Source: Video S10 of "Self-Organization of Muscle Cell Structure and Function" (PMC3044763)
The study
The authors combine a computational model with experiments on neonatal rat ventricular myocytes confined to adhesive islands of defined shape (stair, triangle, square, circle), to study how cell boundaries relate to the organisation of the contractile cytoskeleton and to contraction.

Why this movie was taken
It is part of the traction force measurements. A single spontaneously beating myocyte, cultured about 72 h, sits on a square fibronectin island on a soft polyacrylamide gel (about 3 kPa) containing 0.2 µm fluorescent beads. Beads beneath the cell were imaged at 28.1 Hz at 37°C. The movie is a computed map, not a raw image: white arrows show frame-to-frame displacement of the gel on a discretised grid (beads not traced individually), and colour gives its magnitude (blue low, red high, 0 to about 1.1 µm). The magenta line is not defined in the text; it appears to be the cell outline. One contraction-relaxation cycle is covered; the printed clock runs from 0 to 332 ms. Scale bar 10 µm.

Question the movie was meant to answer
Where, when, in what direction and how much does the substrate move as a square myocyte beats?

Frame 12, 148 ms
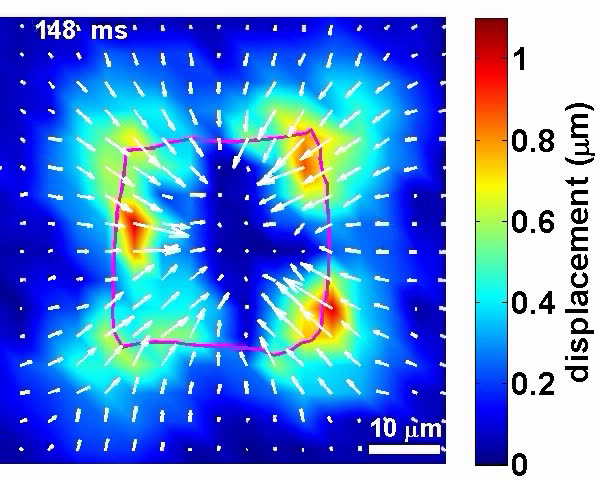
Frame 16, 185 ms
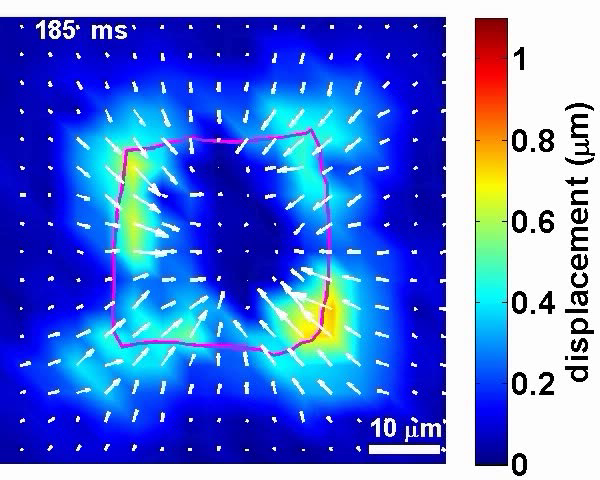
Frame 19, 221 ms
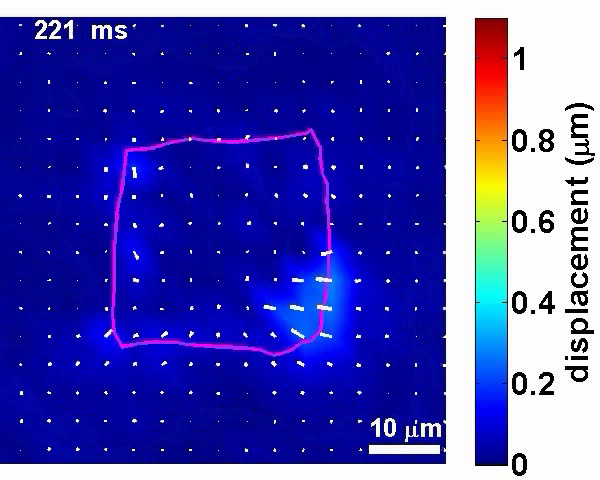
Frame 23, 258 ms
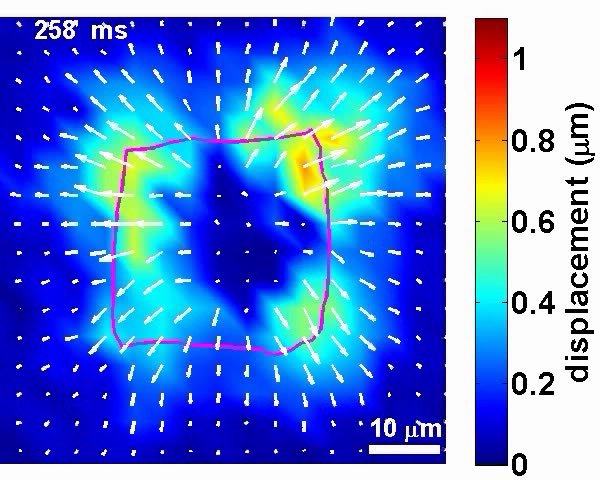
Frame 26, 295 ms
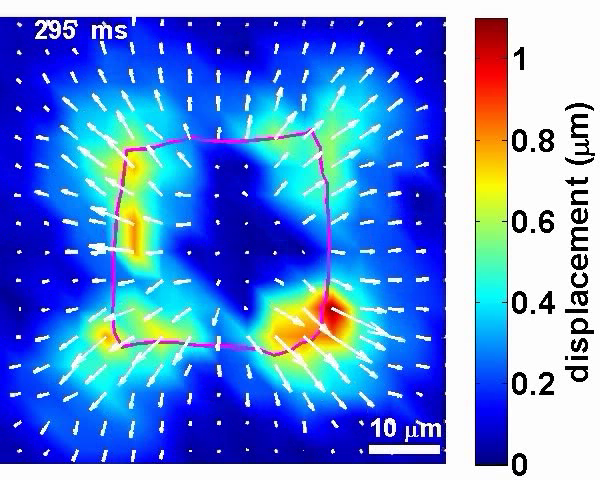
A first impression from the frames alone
Gel at the rounded corner seems to follow an open loop, with its cross-cell motion lagging its along-edge motion. Seen: steps are roughly diagonal inward at 148 and 185 ms, then almost straight across the cell at 221 ms. At 258 ms the outward steps run more along the adjoining edge. They turn toward the cross-cell direction at 295 ms and lie mostly in it at 332 ms. In both contraction and recoil the cross-cell component therefore finishes last. Inference: one myofibril set acting through one adhesion should move the gel out and back along nearly the same line. A loop suggests two sets with different orientation and slightly different timing, or adhesions sharing load differently in pulling and release. The 221 and 332 ms steps are small (about 0.25 and 0.4 µm) and only one beat is shown, so confidence is modest.

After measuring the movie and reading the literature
Gel's turn at one corner cannot be resolved
At one of four corners of a beating square heart cell the gel seems to spring back along a turning path, but the maps pull motion toward steps of about one camera pixel (0.25 µm), the loop is only a third of a pixel wide and one beat was filmed, so it is neither established nor ruled out.

When a heart cell on a soft gel beats, each adhesion drags the gel inward and lets it spring back. One fibre bundle acting on one adhesion should move the gel out and back along one line. The first reader saw gel at the rounded lower-right corner turn during the beat and inferred two fibre sets.

The claim needs many beats, raw beads and fibre staining of this cell; none is available. There is one beat.

The turn is in the map. Averaged over 15 grid points the line of motion is 138 and 140 degrees at 148 and 185 ms, 162 at 221 ms, then 128, 147 and 175 at 258, 295 and 332 ms. After the first recoil step the along-edge part is 49% complete, the cross-cell part 28%. The path closes to 0.06 µm and encloses a loop only about 0.08 µm wide.

The map is coarse. Displacement components avoid values between about 0.11 and 0.17 µm in 6 of 6 histograms from three movies. The gap vanishes when the same vectors are rotated 45 degrees, in 3 of 3 movies, and my digitiser does not create it in synthetic maps. Estimates are therefore pulled toward fixed steps along the image axes of about 0.25 µm, which fits one pixel of the stated camera and objective (16 µm pixel is established knowledge). The loop is a third of that, and 14 of 15 points fit a straight line to within half a pixel.

Yet rounding alone does not explain the turn. Applied to a straight path it leaves the angle near 144 to 146 degrees through recoil, and my idea that the smaller component should fade first held in only about 9 of 15 regions. A further error shared by the whole corner must be assumed. At half a pixel it covers loop area and contraction lag (p = 0.43, 0.41) but leaves recoil lag and turn marginal (p = 0.026, 0.019), uncorrected for choosing among corners and statistics. In recoil lag 1 of 4 corners exceeds it; none of 11 regions in the triangle and circle exceeds even a milder one.

The paper shows one systolic traction map and sums systole only. Other square cells have diagonal and edge fibres, so two pulling directions are plausible but untested here. Loop-like trajectories are known for whole hearts, where 25 frames per second or lower loses them.

Verdict: pixel locking is shown; whether it and its companion errors make the turn is inferred, at about 55%. A real recoil-only turn stays open at a bit over one in four.

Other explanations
A. Real recoil turn at this corner, along-edge return ahead of cross-cell return by 0.38 frame (about 14 ms): about 30%. For: 15 of 15 nodes agree, p about 0.02-0.03 in the harshest null. Against: 1 of 4 corners, 1 beat, loop 0.3 pixel wide, p uncorrected. Its proposed cause (two fibre sets or load sharing) is untested. Other square cells show both diagonal and edge actin and fan-shaped vinculin at the corners (Fig. 3G, I), so two fibre directions are plausible, but the filmed cell was not stained.
B. Uneven whole-cell timing passed through the gel: about 10%. For: upper corners move at 111 ms, lower right still moves at 221 and 332 ms. Against: early outward recoil at upper right should oppose, not hasten, along-edge return at lower right (inference).
C. Gel viscoelasticity, drift or digitising: about 5% together. Against: isotropic lag does not rotate direction (inference); closure within 0.06 µm; digitiser recovers synthetic angles to about 1 deg and the arrows are clear in the raw crop.

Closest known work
Nearest opened: PMC5387404 (by keyword): markers on beating hearts in situ follow a well-conserved contraction-relaxation trajectory, 'a kind of hysteresis loop', put down to viscoelasticity. Same: two-component out-and-back loop. Differs: whole organ, many beats, 500 fps; it reports that 25 fps or lower loses the trajectory by aliasing, close to the 27-28 Hz here. What would be left as new, if real: such a turn at one adhesion corner of a single myocyte, in recoil.
PMC3984432 (by keyword): single hiPSC cardiomyocytes, radial and tangential signals per sector, non-uniform beating; no loop in passages read.
PMC7511828 (by keyword): contraction and relaxation vectors differ in cell sheets.
PMC13574337 (by keyword): heterogeneous sarcomere motion within a beat on soft gels; not gel direction.
PMC3357596 (by keyword): gel beads under neonatal rat and stem-cell cardiomyocytes, peak versus null frames only.
PMC8839168, PMC4671587 (search openings only): sub-pixel interpolation, and PIV underestimating displacement in traction microscopy.

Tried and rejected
My first account, that rounding of the smaller component makes cross-cell motion finish last, was tested and failed: rounding alone leaves the angle near 146 deg at 332 ms, and the smaller component leads in only about 9 of 15 regions. Arrow scale of 59 px/µm replaced by 53.5, then constrained to inward/outward. Rayleigh scan for the unit ran to its upper limit; not used. Independent-rounding null made lower right and upper left look highly significant; not relied on, since neighbouring windows probably share beads. Upper left: significant at quarter-pixel shared error (recoil p = 0.001), not at half-pixel (0.12). Triangle sums do not close, so it is a weak control. Optical flow on the DIC movie failed.

